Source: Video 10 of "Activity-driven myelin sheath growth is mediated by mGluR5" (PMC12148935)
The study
The authors use drugs, mutants, calcium imaging and light stimulation of neurons in living zebrafish larvae to test whether the glutamate receptor mGluR5 has a role in how neuronal activity influences myelin made by oligodendrocytes.

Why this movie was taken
It is a check of the stimulation method. The larva is a grm5a−/− grm5b−/− double mutant (both zebrafish mGluR5 genes disrupted) carrying Tg(chx10:Gal4;UAS:ChRimsonR-tdTomato), so chx10 premotor interneurons carry a red-shifted light-activated channel. 595 nm light is delivered through an optical fibre directed at the hindbrain; in the methods the head is held in agarose and the trunk and tail are free. Single greyscale transmitted-light view; no fluorescent marker is shown. The pale vertical rod below the body is unlabelled; whether it is the fibre is unsure. A companion movie shows a wild-type larva. No clock, scale bar or stimulus mark is visible in the frames supplied; the methods give 100 frames per second for similar recordings, not confirmed for this file, and many frames are duplicates.

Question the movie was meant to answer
What, if anything, does the mutant larva do when the light is delivered?

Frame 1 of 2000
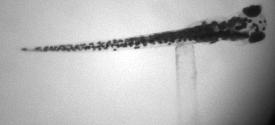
The larva is a locomotor circuit seen from above, with its body axis nearly straight: both pigmented eyes mark the head, and melanophores trace the trunk down to the thin tail tip. This fits axial muscle at or near rest, with no strong contraction on either side, although one still frame cannot show that the fish is motionless or whether the light is on.

In zebrafish, chx10 (V2a) neurons of the hindbrain and spinal cord are mostly glutamatergic and project ipsilaterally, some carrying drive from the hindbrain into the cord. They excite motor neurons, which contract the muscle on their own side. Crossed inhibition between the two halves of the cord turns this drive into alternating left-right bends that travel tailward as swimming.

Here the chx10 cells should carry ChRimsonR, a cation channel that depolarises them under 595 nm light; neither cells nor channel can be seen in transmitted light. Both mGluR5 genes are disrupted, so the test is whether hindbrain stimulation still reaches muscle without this receptor. Fast transmission at these synapses relies largely on ionotropic receptors, so a tail response is plausible. With the head embedded, any response should appear as bending of the free trunk and tail.

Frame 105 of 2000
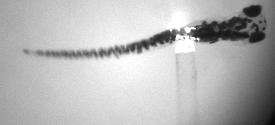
The mutant's locomotor circuit switches from rest to active movement just after the light comes on. The trunk and tail hold the same straight posture until light flares at the rod's tip, identifying it as the probable fibre, and they stay straight for at least four lit frames. The body then bends, 5–11 frames after light onset, while the head stays fixed. The trunk behind the lit region swings toward the fibre side and the caudal body curves back toward the tail tip. This S-shape, with melanophores smeared sideways by fast motion, fits the first bend of swimming, in which the caudal body lags the trunk, though one moving frame cannot show a full left-right cycle.

Probably ChRimsonR depolarises chx10 neurons, which excite motor neurons through fast ionotropic transmission, so this path can work without mGluR5. The brightest spot lies on the anterior trunk, so rostral spinal chx10 cells may be driven along with, or instead of, hindbrain cells. Light leading movement by so little makes coincidence less likely, but a visual startle remains possible.

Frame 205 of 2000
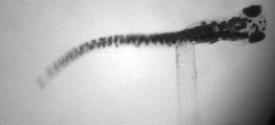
The mutant keeps its swimming circuit beating throughout the light. Its first strokes are the largest: the tail sweeps fibre-ward by at least 0.3 body lengths, then settles to strokes of about 0.2. Between fibre-side bends the tail returns to its resting line and often curls slightly beyond it, while the embedded head stays still. A beat lasts about ten frames, provided no whole cycles hide between views four frames apart, and the bends reach the tail later than the trunk. This is rhythmic swimming rather than a single startle flick.

Sustained chx10 excitation probably supplies the drive, while crossed inhibition, mostly glycinergic in zebrafish, would let the two sides take turns. Neither is visible here, but the pattern suggests that alternating motor output does not require mGluR5. The early large strokes may reflect the peak of the light-gated current before it partly declines, which is a guess.

The light has just gone off, yet the tail is still bent and blurred by movement. ChRimsonR closes within tens of milliseconds, so the tail may be finishing its last stroke, or network activity may briefly outlast the stimulus.

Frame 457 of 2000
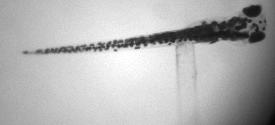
The mutant's swimming circuit runs on in the dark before falling silent. With the light off, the tail curls beyond its resting line to the far side, then sweeps fibre-ward as far as it did late in the pulse. Smaller bends follow, and the body is straight about 24–32 frames after light-off, roughly two to three beats.

Full-sized reversals in both directions fit active contraction better than elastic recoil, which water should damp quickly. A Chrimson variant closes with a time constant of about 20 ms in cultured cells (PMC12074635), so the channel alone probably does not carry the run-on. Excitatory V2a-to-V2a connections, known in larval zebrafish (PMC6744451), could briefly sustain it, apparently without mGluR5. A visually triggered bout could do the same.

The larva then stays quiet, with sharp melanophores and no light at the rod's tip. Its tail first rests about 3% of body length fibre-ward of the starting line and creeps about halfway back by the current frame. Slow recoil of the agarose or body wall is likelier than lasting muscle tone. The quiet tail provides a baseline for testing whether another pulse again brings movement.

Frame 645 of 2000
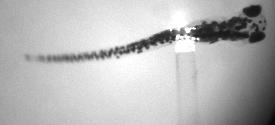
The mutant's swimming circuit turns on again with a second light pulse. The body stays straight and quiet through the dark interval, apart from the tail's slow creep toward its starting line, and remains straight for at least four frames once light flares at the rod's tip. It is bending 5–11 frames after light onset, the same range as in the first pulse. The trunk behind the lit region again swings toward the fibre side and the caudal part curves back, with melanophore blur growing toward the tail tip while the head stays fixed. A single moving frame cannot yet show alternation in this bout.

Two movements, each following light onset by the same short range and separated by a long rest, make a coincidental swim unlikely. Probably ChRimsonR again depolarises chx10 neurons, and the rest was long enough for channels and synapses to recover, so the pathway can be re-engaged without mGluR5. A visual response remains possible, since the eyes may detect scattered light; an opsin-negative sibling given the same pulse would help separate the two.

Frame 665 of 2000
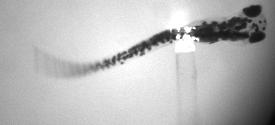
The mutant's swimming circuit keeps running through the second light pulse, and this bout now shows repeated reversals, which its first moving frame could not. From the S-shape, the tail sweeps to the fibre side, partly returns, then swings into a larger fibre-side bend. The trunk next levels while the caudal body still curves toward the fibre. By the current frame the trunk bends fibre-ward again and the tail curls away, with its tip smeared by fast motion. The two fibre-side peaks lie eight frames apart, close to the beat of the first bout, and different phases at different levels fit waves travelling tailward.

Probably, steady chx10 excitation is shaped into rhythm by spinal circuits with crossed inhibition, so repeated rhythmic output does not require mGluR5.

Almost all of these early excursions lie on the fibre side of the resting line, as did the large opening strokes of the first bout. Stronger illumination of near-side chx10 cells could bias ipsilateral motor drive at the start of a bout, though mounting could also explain it.

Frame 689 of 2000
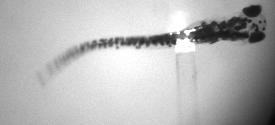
The mutant's swimming circuit keeps cycling throughout the lit interval, with no sign of stopping. The caudal body bends toward the fibre, curls away, bends deeply toward it again, partly levels, then passes through an S-shape to end with the trunk nearly level and the tail bent fibre-ward. At the away-curl the tail tip looks sharp, as expected at a stroke's turning point, when one side's pull gives way to the other's.

The trunk itself swings from side to side not far behind the lit region, though its excursion is only about a quarter of the tail tip's. Each level's motor neurons probably fire later than those ahead of them, but the thin, flexible tail also lags passively in water, so not all of its curvature reports local muscle contraction.

The tail still lies mostly on the fibre side and only just crosses its resting line at the away-curl, yet its curvature reverses, so both sides probably contract, perhaps unequally. Fibre-side strokes are somewhat smaller than the largest early one, as in the first bout after its opening strokes. Continued beating argues against a single startle flick.

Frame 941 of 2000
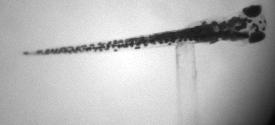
The mutant's swimming circuit beats until the light ends, then falls silent a second time. Through the rest of the pulse the tail alternates fibre-side bends with far-side curls that now go clearly beyond its resting line, about half as far as the fibre-side ones. Both sides therefore contract, with a bias toward the fibre. Once the light is off, the tail passes through a shallow S-shape with a blurred tip and one small fibre-side bend, and is nearly straight within 8–16 frames. It then creeps slowly back toward its earlier resting line and stays quiet.

Unlike the first bout, this one shows no full-sized stroke in the dark, so its leftover motion is probably the last spinal activity and a tail damped by water. Run-on is therefore not fixed; it may depend on the stroke phase or excitation at light-off.

This pulse lasts about 136 frames against about 108 for the first, and the beating lengthens with it. That makes a bout of fixed, self-timed length less likely and favours drive that depends on the light, though vision is not excluded. Without mGluR5, the circuit still starts, alternates and returns to rest.

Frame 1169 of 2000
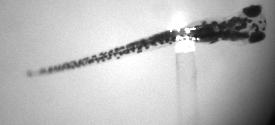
The mutant's swimming circuit is engaged a third time, again only after light returns. Through the dark interval the trunk and tail stay quiet with sharp melanophores, so no spontaneous bout appears. When the fibre tip lights, the body is still straight; 5–11 frames later the trunk behind it begins a slight fibre-ward bend, and by the current frame it has swung to the fibre side with the tail curving slightly back and blurring toward its tip. The head stays fixed.

Three movements with three pulses, each within the same short range after light onset, make coincidence very unlikely. Probably ChRimsonR again depolarises chx10 cells near the fibre, and glutamate release still recruits motor neurons without mGluR5. The response has not visibly slowed with repetition. The first visible bend is fibre-ward in all three bouts, starting in the trunk, which fits stronger drive of near-side cells, although an earlier, smaller far-side bend could fall between views. Alternation in this bout is not yet shown, and a visual response remains possible.

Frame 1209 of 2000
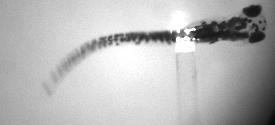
The mutant's swimming circuit turns the third light pulse into rhythmic beating, supplying the alternation its first moving frame could not show. While the light stays on, the tail repeatedly bends strongly fibre-ward and swings back, curling once clearly past its resting line to the far side. The largest fibre-side bend comes early, as in the earlier bouts. The current posture closely repeats one from earlier in this interval, so the motor pattern is revisiting similar phases, again at about ten frames per beat unless whole cycles hide between views.

The body levels are also out of step. At the largest fibre-side bend, the tail tip is sharp and near its turning point while the mid-body is still blurred; in the current frame, the mid-body is sharper and the tail blurred. This fits a wave along the body. In zebrafish, V2a axons descending on their own side help recruit motor neurons in sequence toward the tail, and water drag adds passive lag. Probably this coordination, like the rhythm, survives without mGluR5 across repeated pulses.

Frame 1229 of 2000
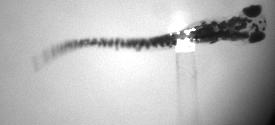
The mutant's swimming circuit is still cycling under the third pulse, with reversals clear in the trunk itself. Just behind the lit region, the trunk swings fibre-ward, returns, and repeats this, ending fibre-ward. The tail goes from its fibre-side bend to a far-side curl within four frames, its farthest reach beyond the resting line so far, then swings fibre-ward again and later ends in a shallower fibre-side curve. Trunk and tail often bend in opposite directions, as expected for a wave spread along the body.

These trunk swings lie close behind the fibre, where tail drag alone is an unlikely cause. Axial muscle there probably contracts on alternating sides.

The light looks steady in every view, so the rhythm probably comes from spinal circuits rather than the stimulus, although pulsing faster than the camera would be hidden. The smaller final bends may be a different stroke phase, so they do not show fatigue.

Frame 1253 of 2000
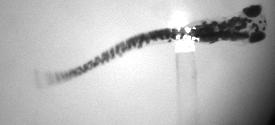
The mutant's swimming circuit holds a regular rhythm under the still-lit third pulse, and the large strokes return, supporting the idea that the smaller bends just before were a different stroke phase rather than fatigue. After a fibre-side bend with the tail tip curling away, the body switches back and forth between two postures: trunk level with the tail swept far fibre-ward, then trunk bent fibre-ward with the tail nearly level. The posture drifts only slightly with each return, ending with the tip curling back and blurred. Such orderly repetition suggests a steady cycle period, though missed strokes could make the beat look slower than it is.

Anterior trunk and tail move almost in opposition, so roughly half a body wave probably separates them. Successive motor pools are probably recruited with delay by descending V2a excitation, while crossed inhibition sets side-to-side switching and water drag adds lag. This timing appears sustainable without mGluR5, but whether it is normal cannot be judged here.

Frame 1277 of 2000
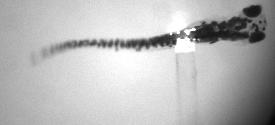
The mutant's swimming circuit keeps beating under the still-lit third pulse, passing through more of its cycle than before. From the S-shape, the trunk moves toward the fibre while the tail is still swept fibre-ward. The tail then curls away, returns as one smooth fibre-side bend, levels, and repeats a shallower version of the opening S. In the current frame, the trunk stays fibre-ward and the blurred tail tip turns fibre-ward again.

The orderly two-posture switching noted earlier was probably partly a product of sampling. Trunk and tail are sometimes opposed and sometimes on the same side, as expected for a bend travelling along the body rather than rocking in place. Motor pools are probably recruited in sequence toward the tail, with the tip also lagging in water.

The repeated S carries the tail less far fibre-ward, but a slight phase difference could explain that as well as weaker drive. Sustained light still produces coordinated beating without mGluR5, with no failure visible.

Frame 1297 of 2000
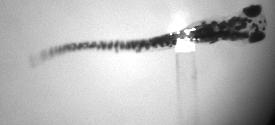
The mutant's swimming circuit completes whole cycles under the third pulse and returns almost exactly to its starting posture. In between, the trunk swings strongly fibre-ward while the tail curls away, then levels as the tail sweeps fibre-ward, and both phases recur in similar form. The body therefore passes through at least two cycles, and strokes could still be missed.

Because the start and end postures match closely, they allow the same-phase comparison lacking earlier. Trunk angle, tail reach and tip blur are all similar, so stroke strength and the lag between body levels show no run-down over this short interval. Partial ChRimsonR desensitisation is possible, but the remaining drive is evidently enough.

Beating this repeatable also needs muscle that relaxes between strokes. In larval zebrafish, motor neurons trigger each contraction with acetylcholine, and fibres then rapidly pump calcium back into internal stores. Probably neither step depends on mGluR5.

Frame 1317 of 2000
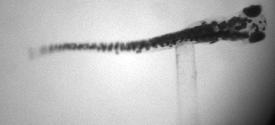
The mutant's swimming circuit keeps beating after the third pulse ends, as it did after the first but not the second. While lit, the tail curls away from the fibre, then sweeps fibre-ward. Once the light is off, it repeats both: a far-side curl with the tip near its turning point, then a fibre-side sweep almost as large as the lit one. In the current frame the trunk is still bent fibre-ward, away from its resting line, and the tip is blurred. The pulse lasted about 152 frames, the longest so far, and the beating filled it.

Water should quickly damp a small tail, so full-sized reversals in both directions fit active contraction better than elastic recoil. ChRimsonR normally closes within tens of milliseconds. Residual depolarisation and recurrent excitation among V2a cells probably carry the rhythm briefly, and this does not seem to need mGluR5. A visually triggered bout could also outlast the light.

The sharper tip could reflect slowing or just stroke phase.

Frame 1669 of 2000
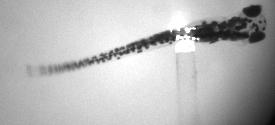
The mutant's swimming circuit first stops, rests, and is then engaged by a fourth light pulse. The third bout's run-on fades through smaller bends, and the body is straight about 24–32 frames after light-off. It stays quiet through the dark until the fibre tip lights again, remains straight at first, and begins a slight fibre-ward trunk bend 5–11 frames after light onset. By the current frame the trunk angles fibre-ward and the caudal body curves gently back. Blur grows from a sharp trunk toward the tail tip while the embedded head stays sharp, so the tail is moving rather than simply held bent.

All four pulses are now followed by movement within the same short range, which strengthens the link to light. Probably ChRimsonR depolarises chx10 cells again, and their synapses onto motor circuits remain usable after three long bouts without mGluR5, with no visible slowing of the response. The opening bend is fibre-ward every time, perhaps because near-side chx10 cells are lit more strongly. One moving frame cannot show alternation in this bout, and repetition does not exclude a visual response.

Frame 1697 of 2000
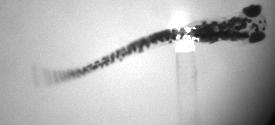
The mutant's swimming circuit turns the fourth light pulse into rhythmic beating, supplying the alternation that its first moving frame lacked. While the light stays on, the tail bends fibre-ward, curls away as the trunk swings fibre-ward, then sweeps into a large fibre-side bend as the trunk levels. It curls back, makes a second large fibre-side bend eight frames after the first, and returns to an S-shape near the opening one but with a stronger curl and more tip blur. The largest strokes again come early in the bout and lie on the fibre side of the resting line.

During one return, the mid-body is smeared sideways while the stretch behind it is sharper. That stretch probably moves little at that moment, between regions at different stroke phases, as expected for a wave along the body.

Probably sustained chx10 excitation still recruits motor pools in sequence, with crossed inhibition switching sides and water adding lag. Full-sized reversals after three bouts, at the same beat as before, suggest that neither transmission nor muscle has obviously failed without mGluR5.

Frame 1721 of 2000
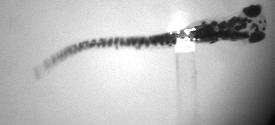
The mutant's swimming circuit keeps beating under the still-lit fourth pulse, and this bout now shows a repeating cycle. From the S-shape the tail sweeps fibre-ward, curls away to a sharp-tipped turning point, and within about four frames reaches a deep fibre-side bend, again sharp-tipped. It then recovers through a level posture, and the S and the fibre-ward sweep recur in their original order. That sequence is stronger evidence for a rhythm than one matching posture.

The two opposite turning points limit a stroke to about four frames, so a full cycle probably lasts no more than about ten, matching the beat found in the earlier bouts. It can be given in frames, but not in seconds.

The repeated sweep is shallower, with the trunk slightly more fibre-ward, so a small phase slip explains it better than weaker muscle. Probably spinal circuits time these reversals under steady chx10 drive, and that timing persists into a fourth bout without mGluR5.

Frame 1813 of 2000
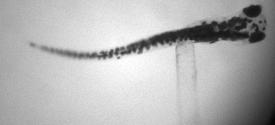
The mutant's swimming circuit beats through to the end of the fourth pulse, and the body is still fully bent once the light is off. Through the rest of the pulse the tail alternates fibre-side bends with far-side curls, as the trunk levels and swings fibre-ward in turn. Strokes are smaller than those that opened the bout but hold steady, still at about ten frames per beat. Both postures recur in the dark: a fibre-side bend, then a far-side curl with trunk angle and tail shape close to a lit one, so the stroke has not visibly shrunk at light-off.

The light went off within the last eight frames, less than one beat. This could therefore be either the last light-driven stroke or the start of a run-on like those after the first and third pulses, probably carried by residual depolarisation and recurrent V2a excitation. The tail tip is sharp, which may mean slowing or just a turning point. Coordination persists to the end of the fourth pulse without mGluR5, but this bout's stop is not yet seen.

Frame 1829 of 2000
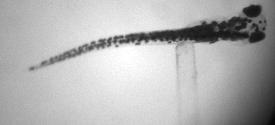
The mutant's swimming circuit keeps beating after the fourth pulse ends, settling the earlier doubt: this is a run-on, not one last stroke. With no light visible at the fibre tip, the tail goes from its far-side curl to a deep fibre-side bend within four frames. The trunk then swings fibre-ward while the blurred tail tip is still moving, the tail curls away again, and it sweeps back fibre-ward.

Full-sized reversals argue against passive recoil, which water should damp quickly. Probably recurrent excitation among V2a cells, with crossed inhibition, carries the rhythm briefly, as after the first and third pulses, and apparently without needing mGluR5. Descending drive from a visually triggered bout could do the same.

The latest fibre-side bend is shallower than the one 12 frames before, and the whole body is sharp. The circuit may be winding down as its excitation decays, but a turning point or different stroke phase would look similar, so the stop is still unconfirmed.

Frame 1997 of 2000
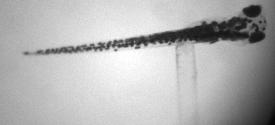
The mutant's swimming circuit falls silent after the fourth pulse, confirming the stop that was still uncertain. The tail, bent fibre-ward in the previous frame, is almost straight within four to eight frames. It then stays quiet through the current frame, with sharp melanophores, no visible light at the fibre tip and only a very slow creep of the tail toward its earlier line. The run-on therefore lasted about 24–32 frames, two to three beats, as after the first and third pulses.

Probably recurrent V2a excitation decays below what motor neurons need to fire. Axial muscle then relaxes on both sides, and the elastic notochord and body wall hold the body straight. Without mGluR5 the circuit still shuts itself down, leaving no further bout.

Over the movie, this mutant beats rhythmically with all four pulses and only then, resting between them. That supports mGluR5 being unnecessary for light-evoked swimming, although a visual response is not excluded. The movie says nothing about myelin.

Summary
In zebrafish, chx10 (V2a) neurons excite motor neurons on their own side, while crossed inhibition makes the two sides take turns, sending bends tailward as swimming. In this mGluR5 double mutant, ChRimsonR should let light start that circuit, though neither cells nor channel are visible.

The larva rests straight, and moves only around four light pulses, beginning near frames 97, 637, 1157 and 1657. Each time it stays straight at first, then bends 5–11 frames after light onset, with a fibre-ward trunk bend as the first visible movement. The embedded head stays still while trunk and tail reverse curvature about every ten frames per beat, if no whole cycles hide between views four frames apart. Bends reach the tail about half a cycle after the anterior trunk, as expected for a travelling wave. The first few strokes of each bout are the largest and lie on the fibre side; later ones are smaller, cross the resting line and hold steady. After the first, third and fourth pulses, large strokes continue briefly in the dark; after the second the tail settles almost at once.

Probably fast ionotropic transmission carries this drive without mGluR5. Seconds cannot be given, because no clock is shown and the file's frame rate is unconfirmed.

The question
The mutant larva swims in place when the light is delivered: its trunk and tail beat rhythmically during all four pulses and settle after each one. Frames 97–105, 637–645, 1157–1169 and 1657–1669 show light coming first and movement following; 665–689, 1209–1297 and 1697–1721 show reversals; 457 and 1997 show rest. Pulses of about 108, 136, 152 and 152 frames give bouts of matching length, and no bout occurs in the dark intervals, so coincidence is very unlikely. The companion wild-type larva also swims with each of five pulses, though it is already starting to move just before one is seen lit. It beats slightly more slowly in frames (about 11–12 per beat), starts later and runs on longer after light-off, and it also moves twice with no light visible. These are one animal each with unconfirmed frame rates, so the differences cannot be put down to genotype. The movie only partly answers why the larva moves: a visual response is not excluded without an opsin-negative sibling. Loss of mGluR5 therefore does not prevent light-evoked swimming here; myelin is not tested.

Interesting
1. Swimming outlasts the light by about 24–32 frames, two to three beats, after three of four pulses, but hardly at all after the second. Recurrent V2a excitation, known between these cells in larval zebrafish (PMC6744451), could sustain it, or a visually triggered bout could. I am confident of the run-on, unsure of its cause and of why it is sometimes missing. Motor nerve recordings in opsin-positive and opsin-negative siblings, with varied pulse lengths, would help separate these.

2. Light that looks steady produces alternating beats, and the brightest tissue is anterior trunk rather than obviously hindbrain. Rostral spinal V2a cells may be driven directly, with spinal circuits making the rhythm. The fibre-ward opening bend in every bout would fit stronger drive of near-side cells. I am moderately sure of the light's position, less of the cells involved. Restricted illumination before and after spinal transection, with the fibre moved to the other side and a logged light signal, would test this.

3. After each bout the tail rests about 3% of body length fibre-ward of its first position and creeps partly back during the following rest. Lasting muscle tone on one side could do this, but slow recoil of the agarose or body wall is more likely, since the creep is smooth and follows strokes biased to that side. I am confident of the shift, not of its cause. Longer recovery, fibre placement on the opposite side and a final paralysis step would distinguish them.

